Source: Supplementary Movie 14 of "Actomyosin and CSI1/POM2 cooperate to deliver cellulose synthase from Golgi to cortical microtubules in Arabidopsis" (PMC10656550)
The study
The authors use live-cell imaging, mutants and inhibitors in Arabidopsis seedlings to ask how cellulose synthase leaves the Golgi and reaches compartments at cortical microtubules, and what actin, myosin, microtubules and the protein CSI1/POM2 do in this. CSI1/POM2 was already known to bind both cellulose synthase and microtubules.

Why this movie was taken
It examines the relationship between CSI1/POM2 and cortical microtubules. Four-day-old dark-grown seedlings expressing 3×YFP-CSI1/POM2 (green) and the tubulin marker mCherry-TUA5 (magenta; microtubules) were treated with 20 µM oryzalin for 8 h to depolymerise microtubules, then moved to water. The cells are probably epidermal cells of the lower hypocotyl, the paper's default. Single merged panel; overlap looks white. Imaged every 1 min after transfer to water; the first frame is labelled "Wash out" and the last 497 min, so the start of the printed clock is unsure. Yellow and white arrows were added by the authors. Scale bar 3 µm.

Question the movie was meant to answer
After oryzalin is removed, where and when do the microtubule and CSI1/POM2 signals appear, and how do they relate to each other in space and time?

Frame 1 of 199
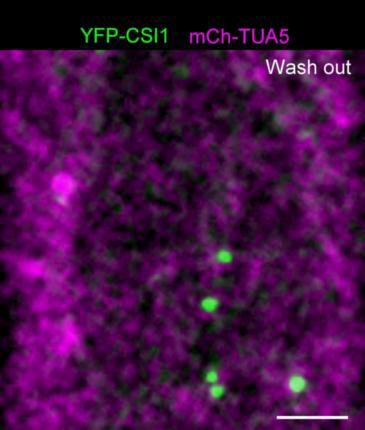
The cortex of this hypocotyl cell has lost its microtubule tracks. mCherry-TUA5 forms a patchy haze with no clear filaments, as expected if eight hours of oryzalin, which binds tubulin dimers and blocks their assembly, left the tubulin mostly unpolymerised. The brighter haze along both flanks is probably thicker cytoplasm where the cell curves away.

In an untreated, elongating cell, cortical microtubules lie just beneath the plasma membrane and guide cellulose synthase complexes as they spin cellulose into the wall. CSI1/POM2 links the two, binding both enzyme and microtubule, and in other work it appears as many small particles lined up along microtubules.

Here, CSI1 is instead concentrated in five compact bodies, roughly half a micrometre or a little more across, with little distinct signal between them. Most show no matching tubulin enrichment; the paler one, apart from the others, may contain some. They could be CSI1-rich compartments or protein condensates that persist or form without microtubules; this frame cannot tell which, and cellulose synthase is not labelled.

Washing out the drug should let tubulin polymerise again. The test is whether CSI1 joins microtubules only after they form, or whether new microtubules appear where CSI1 already sits.

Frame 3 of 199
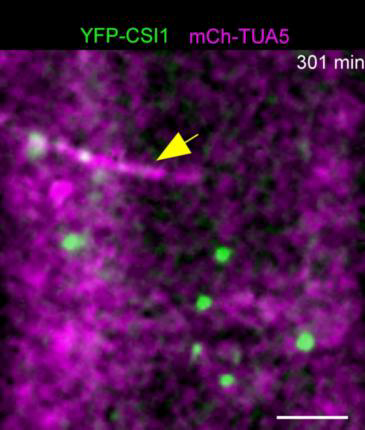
Tubulin is polymerising again at the cortex. By 300 min a faint mCherry-TUA5 filament runs inward from one flank of the cell, and a minute later it is sharper and reaches about 2 µm further. That is within the few micrometres per minute known for growing plant microtubules, although better focus could account for some of the gain.

CSI1 is already present on this microtubule, or bundle. Weak YFP signal overlaps it at 300 min, and by 301 min a distinct CSI1 spot sits on it, with a larger CSI1-containing body at its flank end. Because the filament existed when first seen, these frames cannot show whether CSI1 marked its starting point or bound afterwards.

Most CSI1 bodies remain off the filament, so CSI1 accumulation alone does not appear sufficient to start a microtubule. Four of the five lie within about 0.2 µm of their places in the "Wash out" frame, so they are either strikingly stable or that frame was taken much less than 300 min earlier.

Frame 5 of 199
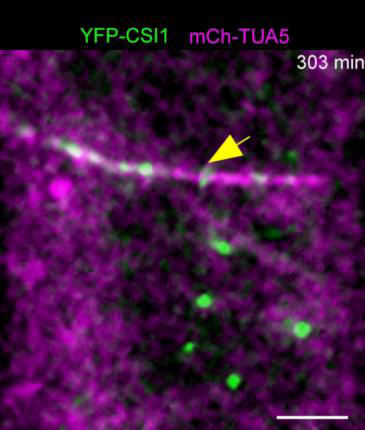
The microtubule is elongating rapidly across the cortex, and CSI1 is loading onto the newly made polymer. Its free end advances about 2.5 µm in each of two successive minutes, so this is probably plus-end growth; such steady extension makes a focus change less likely as the cause of the earlier gain.

CSI1 follows tubulin here. The stretch added by 302 min is largely free of distinct CSI1, but by 303 min it carries a patch, and two more lie on or beside polymer less than a minute old, behind a tubulin-rich tip. This favours CSI1 binding along the lattice after assembly rather than leading growth, though dim CSI1 could be missed.

A faint, broad oblique band also appears through a previously isolated CSI1 body, which becomes elongated. It is less than half as strong as the microtubule and spans about 5 µm within a minute, faster than the microtubule itself grows, so a passing strand of cytoplasm explains it better than a new filament started by that body. The other central bodies persist with little movement, so the CSI1 on the microtubule probably comes from elsewhere, perhaps a diffuse pool or the bodies lost near the flank.

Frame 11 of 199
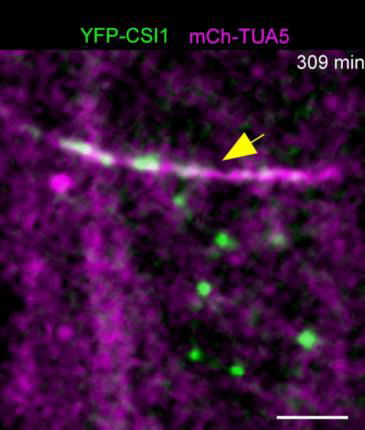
The microtubule has nearly stopped growing but has not collapsed. After advancing about 2.5 µm per minute, its free end gains only about 0.6 µm in six minutes. Plant microtubules are known to pause, and an obstacle or local tubulin shortage could contribute; the tip may also have left focus.

CSI1 stays on the polymer and is most concentrated on the older half toward the flank, where one patch stays in place and lengthens. Farther out, the two spots that loaded onto the newest polymer by 303 min hold their places to within about 0.3 µm until 309 min, so this CSI1 is attached to stationary lattice rather than following a tip. Between these spots and the older half, CSI1 is weak and changeable. There is still no persistent CSI1 cap at the tip.

The oblique band is gone by about 305 min, while the CSI1 body it crossed survives and rounds up again, so that body neither depended on the band nor sustained it. Small CSI1 particles appear between this body and the microtubule at 305–307 min, and one lies close to the microtubule at 309 min; whether they are the same particle, or deliver CSI1, is unclear.

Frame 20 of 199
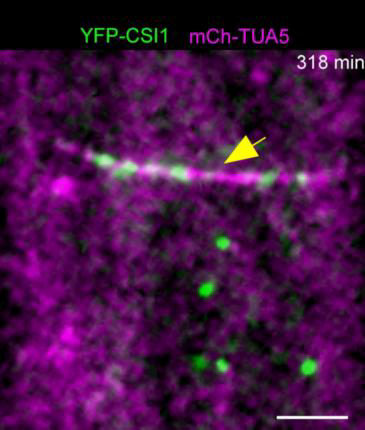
The microtubule keeps its length. Its flank end looks shorter at 318 min, but the faint polymer there shows no steady loss over the preceding minutes, so a dip out of focus is likelier than depolymerisation. The free end also holds, and the pause continues.

CSI1 is travelling along this stationary polymer. The patch nearest the flank moves toward the free end at about 0.1 µm per minute, and the large patch beside it resolves into several particles from 315 min. From about 315 min two spots on the younger half also creep toward the free end. A shared direction and steady pace on polymer that is not growing suggest slow transport. In other work CSI1 travels with cellulose synthase along microtubules, but at the enzyme's usual 0.3–0.35 µm per minute (PMC3952479), so the movement here is slower; binding and release at neighbouring sites could add to it.

Off the microtubule, two CSI1 bodies hold still, a third drifts steadily about 1.2 µm away from it, and two others draw together. Such slow movement suggests attachment at the cortex rather than free streaming, and none of these persistent bodies is joining the microtubule.

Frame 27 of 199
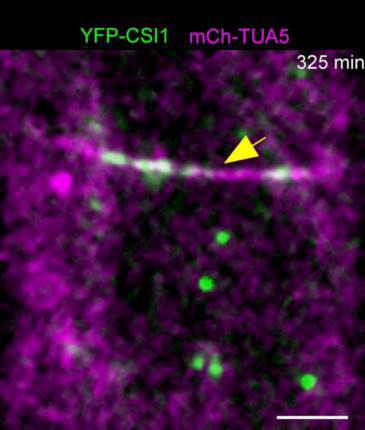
The microtubule persists in a paused state while CSI1 keeps travelling along it. Faint polymer is visible at the flank at 319 min and fades again by 324–325 min; changes that fast suggest that end curves in and out of focus. The free end shows no sustained growth.

On the older half, CSI1 patches fuse into an almost continuous stretch at 320–321 min, then resolve into separate patches by 323 min. Through these mergers the whole group shifts toward the free end at roughly 0.07–0.1 µm per minute, and its leading particle pulls ahead of the rest. This continuity favours slow transport over patches simply binding and releasing in place, although its pace is slower than typical cellulose synthase movement in other work. The outer spots gather into one patch.

One CSI1 body appears off the microtubule at 323 min and is gone a minute later, so a mobile population probably exists. The five long-lived bodies stay off the polymer; the drifting one moves another 0.6 µm away.

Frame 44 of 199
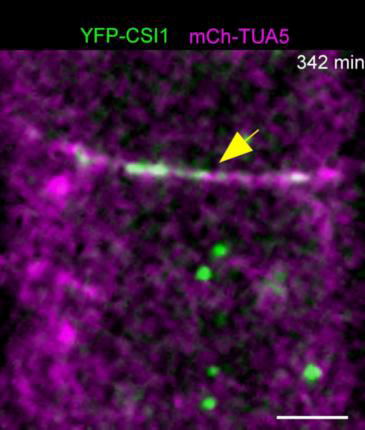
A second microtubule emerges from the flank while the first stays paused. From about 334 min a thin tubulin filament lengthens inward at roughly 0.15–0.2 µm per minute, and by 342 min its tip has left the flank haze with almost no CSI1 on it. Tubulin therefore appears first here too.

The first microtubule's length does not clearly change, but CSI1 is carried along it. A small particle leaves the front of the older half's CSI1 by about 325 min, crosses the CSI1-poor middle stretch at about 0.1 µm per minute and is still traceable, though dim, near 342 min. Patches behind it shift the same way at 0.06–0.1 µm per minute, while the patch near the free end barely moves, so the polymer itself is not sliding. Slow transport along the lattice is likely, perhaps with cellulose synthase. CSI1 also becomes visible nearer the flank end from 339 min.

Off the microtubules, the lower pair separates as one body travels about 1.3 µm, while the upper two approach without fusing. None of these bodies visibly supplies a microtubule. Other CSI1 bodies, at 328 and 331 min, are only transient.

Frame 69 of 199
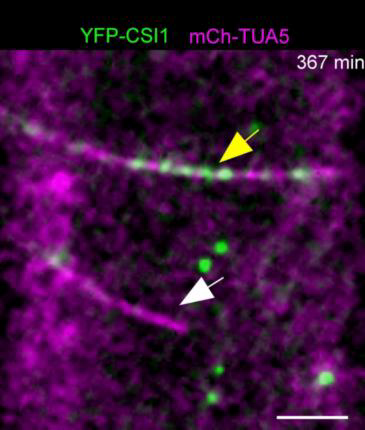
The second microtubule keeps lengthening across the cortex, and most of it does so without CSI1. Its inner end advances about 4 µm in 25 min, roughly 0.16 µm per minute. That is about fifteen times slower than the first microtubule's burst, yet the advance is nearly constant with only brief hesitations, so assembly here is slow rather than interrupted by long pauses or collapses. No CSI1 body marks its tip. A CSI1 patch becomes visible at the flank end from about 355 min, some twenty minutes after this filament appeared, and only faint CSI1 lies farther along it. Tubulin again comes first, but loading lags much more than on the first microtubule, perhaps because free CSI1 is limited.

The first microtubule persists with little net growth. CSI1 on its middle stretch creeps toward the free end at near 0.1 µm per minute, supporting slow transport, while the outermost patch stays put, so not all bound CSI1 travels. By 367 min the larger inner patches have resolved into a row of particles.

The five long-lived bodies persist, and none visibly joins either microtubule.

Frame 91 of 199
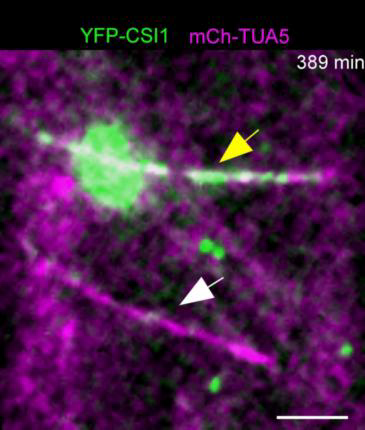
The second microtubule keeps growing into new cortex, still ahead of CSI1. Its inner end advances nearly 4 µm in 22 min, about 0.18 µm per minute, with no sustained pause. A faint CSI1 patch behind it moves the same way at about 0.1 µm per minute, more slowly than the tip, and a second leaves the flank end from about 379 min. CSI1 thus spreads along this polymer partly by travelling on it, while the tubulin-rich tip remains bare.

The first microtubule's free end holds its position. Between 378 and 389 min, CSI1 patches from its flank to its middle all creep outward, at roughly 0.08–0.09 µm per minute. This coordination favours slow transport, perhaps with cellulose synthase.

Off the polymer, the upper two CSI1 bodies meet at about 382 min and stay in contact, though they still resolve as two lobes at 389 min, so contact does not make them coalesce at once. The lower two appear as one by 385 min, through close contact or overlap.

A 3–3.5 µm round signal covers part of the first microtubule at 389 min and was absent a minute before. Its size and suddenness suggest an organelle passing beneath the cortex, possibly an autofluorescent plastid, rather than CSI1 assembly; it obscures the CSI1 there.

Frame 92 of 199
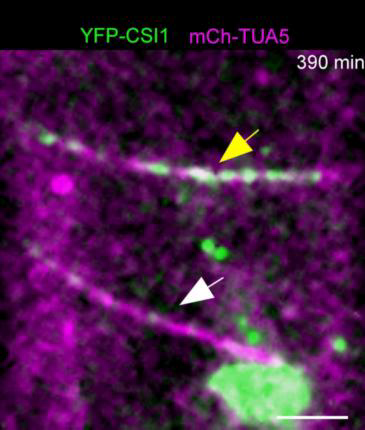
A large organelle is probably streaming beneath the cortex while the microtubules above it stay anchored. The 3–3.5 µm round signal leaves the first microtubule within a minute, and a similar one, more than 4 µm across, appears about 11 µm away beside the second microtubule's inner end. If it is the same organelle, it moved near 0.2 µm per second, plausible for actomyosin-driven streaming; it could also be another one. Either way, this is not CSI1 assembling or dispersing.

The uncovered stretch of the first microtubule is still in place and carries separate CSI1 patches with tubulin-rich gaps, so the passage did not strip CSI1 off. Farther inward, one long patch resolves into two.

Two CSI1 bodies now lie close to the second microtubule near its tip. The larger may be the lower body, moved about 2.6 µm, or a new arrival, since the organelle covers its old position. The paler tip may reflect CSI1 loading or the organelle's signal.

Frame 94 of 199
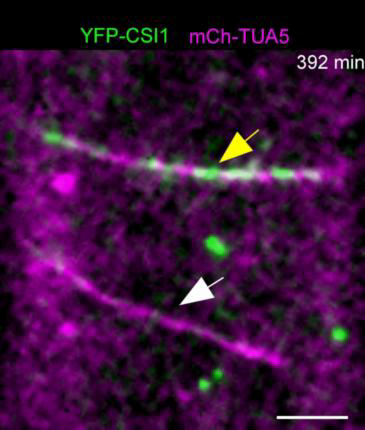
The second microtubule is still a largely bare polymer, and the streaming organelle has not altered it. Once the organelle leaves, by 391 min, the tip is tubulin-rich without distinct CSI1, so its paleness a minute earlier was probably the organelle's signal rather than CSI1 loading. The tip has hardly advanced, but two minutes is too short to call this a pause.

The two CSI1 bodies beside that tip are gone at 391 min, while two similarly spaced bodies sit on the microtubule's other side, about 2.5 µm away. They may be one pair displaced and returned as the organelle passed, or the lower pair, previously hidden. If they are that lower pair, its apparent fusion was only overlap or close contact. Neither explanation shows CSI1 being delivered to the polymer.

The upper pair, in contact for almost ten minutes, loses its dividing notch by 391 min and now forms one elongated body, as expected if the two are fusing. On the first microtubule, neighbouring CSI1 particles merge into longer patches at 392 min, matching the reshuffling seen before.

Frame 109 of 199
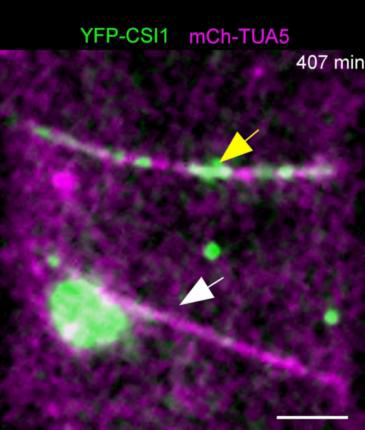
The second microtubule has grown across to the cell's far flank, still with little CSI1. Its tip reaches the flank haze by about 400 min at nearly its earlier pace, without a CSI1 cap, and can hardly be followed after that. The weak CSI1 behind it is not all fleeting: faint patches travel toward the far flank at about 0.1 µm per minute, and one settles past the middle from about 401 min. Loading onto this polymer is poor as well as late; polymer age alone cannot explain the difference from the heavily occupied first microtubule.

On the first microtubule, CSI1 now moves both ways at once. A patch near the flank creeps inward at about 0.1 µm per minute until 399 min, and another leaves the outer half for the free end, while from about 394 min patches on the older half reverse and head for the flank at the same pace. Movement in both directions along one track is known for cellulose synthase (PMC3952479) and rules out sliding of the polymer.

The upper two CSI1 bodies have become a single round body by about 394 min and stay so, which favours coalescence, although stacking remains possible. The lower pair comes apart at 402 min, and its last small remnant is lost after 405 min, through dispersal or leaving focus; transfer to polymer is not visible. Another large organelle probably arrives at 407 min.

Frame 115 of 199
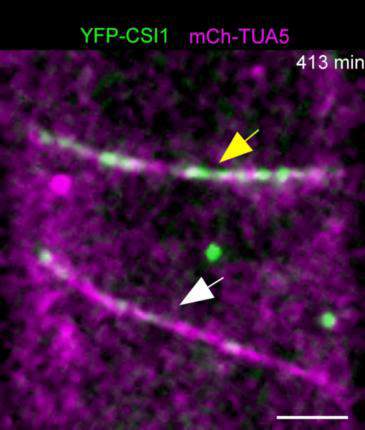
CSI1 on the first microtubule now moves back toward the flank. Three patches on its older half and middle creep that way by about 0.4–0.6 µm in six minutes, near 0.1 µm per minute, while a spot closer to the free end stays put, so the polymer itself is not sliding. Earlier patches crept outward at similar speeds. Travel both ways along one track is known for cellulose synthase, so CSI1 moving with it remains plausible, but the enzyme is unlabelled. Particles also fill the tubulin-rich gap beyond the large middle patch, perhaps by fresh binding or by that patch breaking up.

The second microtubule has stopped extending near the far flank and is slowly acquiring CSI1. One patch past its middle holds its place, and a spot at its flank end becomes clearer by 412–413 min, so loading is weak but no longer only fleeting. A gap at 409 min closes within a minute, more likely lost focus than lasting severing.

The streaming organelle is gone without displacing either microtubule, and the two remaining CSI1 bodies stay off them.

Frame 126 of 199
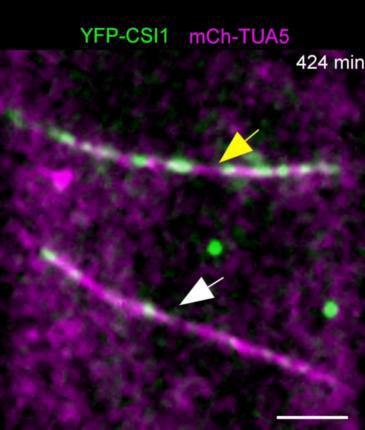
CSI1 now occupies the first microtubule out to its free end, while the second remains sparsely loaded. On the first, a large middle patch creeps steadily toward the flank, about 0.8 µm in 11 min, extending the earlier flankward movement, while patches nearer the flank begin to move the other way. A spot nearer the free end stays put, so the lattice is not sliding. CSI1 particles beyond that spot line up on paths leading away from it toward the free end, on polymer that stopped growing long ago, so they probably travelled there, although direct binding could add to them. The length of the polymer does not clearly change.

On the second microtubule, CSI1 persists at the flank end, and weak signal on the middle stretch gathers into a compact spot by 424 min. The patch past the middle divides from about 414 min: a faint remnant stays, while the larger part creeps toward the far flank at roughly 0.13 µm per minute. Its far tip gains at most about half a micrometre, consistent with a near-pause.

The two free CSI1 bodies shift by less than half a micrometre, and neither visibly supplies a microtubule.

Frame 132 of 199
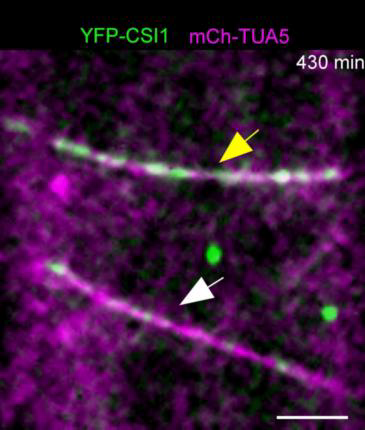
CSI1 is held at a few sites on the otherwise sparsely loaded second microtubule, and part of it arrives there by travelling. The spot on its middle stretch stays put for all six minutes, though it dims. The patch that has been creeping outward continues until about 428 min and then stops, nearly 3 µm behind a tip that gains no length, and brightens into a clear patch there. This CSI1 was therefore carried along existing lattice to its new place rather than simply bound from the cytoplasm. The flank-end CSI1 spot moves inward by about 0.6 µm, near 0.1 µm per minute, a pace matching the other travelling patches.

On the first microtubule, the large middle patch moving toward the flank meets a neighbour coming the other way, and the two join by about 428 min, so CSI1 particles there do not share one direction. Weak CSI1 clouds hover beside its outer half until 427 min; they may be passing compartments, but no transfer is visible.

A faint, CSI1-poor oblique streak near the far flank at 430 min may be a third microtubule. The two CSI1 bodies stay off all polymer.

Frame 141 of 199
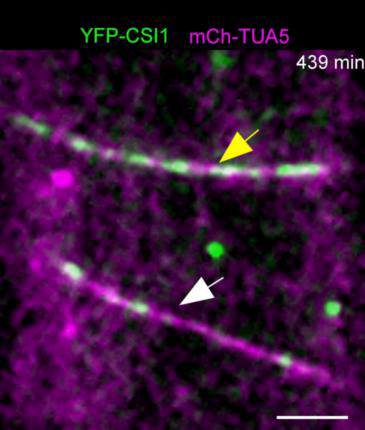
CSI1 is now concentrating at three separate sites on the second microtubule, although most of its length stays sparsely loaded. The patch near the far flank stays put, flickering but distinct again by 439 min. The flank-end spot brightens and creeps inward by about 0.6 µm, near 0.09 µm per minute, until about 438 min. The middle spot brightens from 433 min and then starts to creep the opposite way, toward the flank, at a similar pace. The two are closing on each other from both sides, so neither sliding of the polymer nor a shrinking end can explain the movement, and the tubulin at the flank end does not steadily retreat; transport along existing lattice fits better.

The first microtubule remains occupied nearly throughout. CSI1 that had reached its free end turns back toward the flank at about 0.1 µm per minute and joins other patches into one long patch by 439 min, so direction can reverse at the end of the track.

The oblique streak near the far flank does not last; another comes and goes at 436 min, too brief for a lasting third microtubule. Diffuse CSI1 clouds pass beyond the first microtubule without visible transfer, and the two free bodies stay off both polymers.

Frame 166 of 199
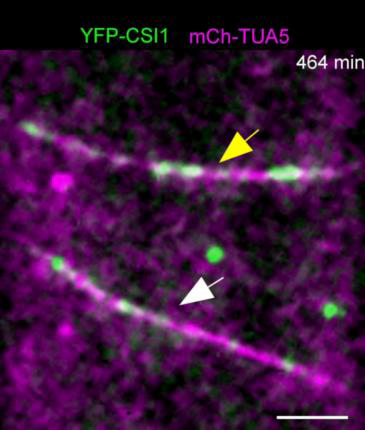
Both microtubules persist without clear change in length while CSI1 keeps travelling along them. On the second, the flank-end spot creeps back toward the flank by about 1 µm until about 454 min, then turns inward again from 460 min, so one patch can reverse direction on unchanged lattice. The middle spot spreads into a longer stretch, splits in two by 460 min, and part of it moves toward the flank at about 0.08 µm per minute while another part holds still. The patch near the far flank stays put but weakens for a time.

On the first microtubule, nearly continuous CSI1 resolves into distinct patches by 447 min. One of them travels about 2 µm toward the free end at 0.1 µm per minute and merges by about 456 min with the stationary patch there. A patch nearer the flank moves toward the flank until 450 min, and a middle patch moves outward from 456 min, so much of the older half becomes CSI1-poor by 464 min. CSI1 has largely moved off this stretch while its polymer remains, so occupancy can change without losing the track.

The two CSI1 bodies barely move and join neither microtubule.

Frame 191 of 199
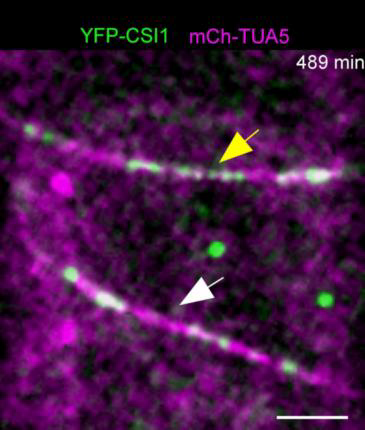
Neither microtubule clearly lengthens over these 25 min, yet CSI1 keeps moving along both, so its redistribution does not depend on new growth. On the first microtubule, the patch near the free end creeps outward by about 1.2 µm, roughly 0.1 µm per minute, then stalls by about 480 min. The middle patch moves less and breaks into a row of particles by 485–489 min, some of which head back toward the flank. These unequal and opposite shifts fit transport along stationary lattice rather than polymer sliding. A patch returns to the CSI1-poor older half by 468 min and continues outward at about 0.07 µm per minute; its path leads from the flank side, so reloading here probably comes largely by travel.

On the second microtubule, CSI1 near the flank end moves inward again, about 0.8 µm by 481 min, and then stalls, while the patch near the far flank barely moves. The middle patch becomes longer and stronger by 485 min. Beyond it, several smaller spots set off toward the far flank at 0.07–0.09 µm per minute and populate polymer that had stayed bare.

The two persistent CSI1 bodies remain separate from both microtubules, making them unlikely direct sources. A small particle sits beside one of them at 468 min and is gone a minute later.

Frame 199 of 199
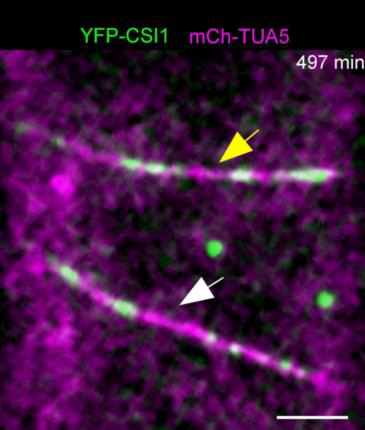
CSI1 continues to move on microtubules that are not visibly lengthening. On the second microtubule, the middle patch tightens and creeps toward the far flank by about 0.6 µm, near 0.07 µm per minute, and two smaller spots beyond it go the same way. The flank-end and far patches nearly hold their places, so the whole polymer is not sliding. Transport along the lattice is likely, but slower than the 0.3–0.35 µm per minute usual for cellulose synthase in other work (PMC3952479), and the enzyme is unlabelled here.

On the first microtubule, particles that leave the middle stretch in opposite directions open a CSI1-poor gap; those moving outward gather into a compact spot by 496 min, and patches near the free end merge. Travel accounts for most of this, though local binding and release could contribute.

Both free CSI1 bodies stay put. Across the movie, visible polymer precedes most CSI1 loading, which is uneven and changes without loss of the track, and no persistent body is seen to start or supply a microtubule. How the first filament began was missed, so a role for CSI1 there remains open.

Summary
In elongating plant cells, cortical microtubules guide cellulose synthase, and CSI1 links enzyme to track. At "Wash out" this cell's cortex has no clear microtubules, and CSI1 sits in five compact bodies. By 300 min tubulin is polymerising: a first microtubule, or bundle, carries weak CSI1 when first seen, then grows about 2–2.7 µm per minute until 303 min, with CSI1 patches appearing behind its tip. It then nearly stops but persists, with no clear later change in length, while CSI1 patches travel along it. A second microtubule is visible from about 334 min, lengthens at a nearly constant 0.17 µm per minute and reaches the far flank by about 400 min. It is almost bare until then and gains CSI1 gradually, mainly after 400 min, until its mean signal approaches that of the first. Both polymers persist to 497 min while CSI1 keeps moving on them in both directions. Of the five free bodies, two merge into one, two are lost and one persists, leaving two, both off the microtubules. A large organelle passes at 389–390 min without displacing the microtubules, and another probably at 407–408 min.

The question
The movie answers this partly. Polymer precedes most CSI1 loading. On the first microtubule, the stretch added by 302 min lacks distinct CSI1 but carries a patch by 303 min (frames 4–5). On the second, the lag is tens of minutes: tubulin is there from about 334 min, a flank-end CSI1 patch from about 355 min, and most of the polymer is bare at 367–390 min (frames 69–92), with distinct patches by 430–497 min (frames 132–199). CSI1 then overlaps the lattice as patches that travel along it, merge and split, with no lasting cap at the growing tip. CSI1 bodies also exist without microtubules (frame 1), and none is seen starting or supplying one. The first filament's origin was missed, the early recovery is not shown, and this is one cell with two microtubules.

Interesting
First, the two microtubules behave differently: the first grows about fifteen times faster and gains CSI1 within a minute, while the second grows slowly and stays sparse for over an hour. Bundling, lattice state or a limited CSI1 pool could explain this. I am confident of the difference but not its cause. Tubulin intensity measurements across many filaments, and photobleaching of CSI1, would help.

Second, CSI1 patches move along both microtubules at about 0.1 µm per minute, some for 2–3 µm, in both directions and sometimes reversing, while other patches on the same polymer stay still. Much of what looks like new loading on old lattice is a patch arriving from elsewhere on it. In other work CSI1 travels with cellulose synthase both ways along microtubules at 0.3–0.35 µm per minute (PMC3952479), and long 20 µM oryzalin treatment slows the enzyme only modestly, for example to about 0.4 µm per minute in one study (PMC6161165), so the pace here is unusually slow. I am sure of the movement, less of its mechanism. Labelled cellulose synthase and isoxaben, which removes the enzyme from the membrane, would test this.

Third, free CSI1 bodies persist for hours, and two that met at about 382 min became one by 391–394 min and stayed one to the end. This favours coalescence of condensates or compartments, but stacking is not excluded. Photobleaching, three-dimensional imaging and endomembrane markers could distinguish these.

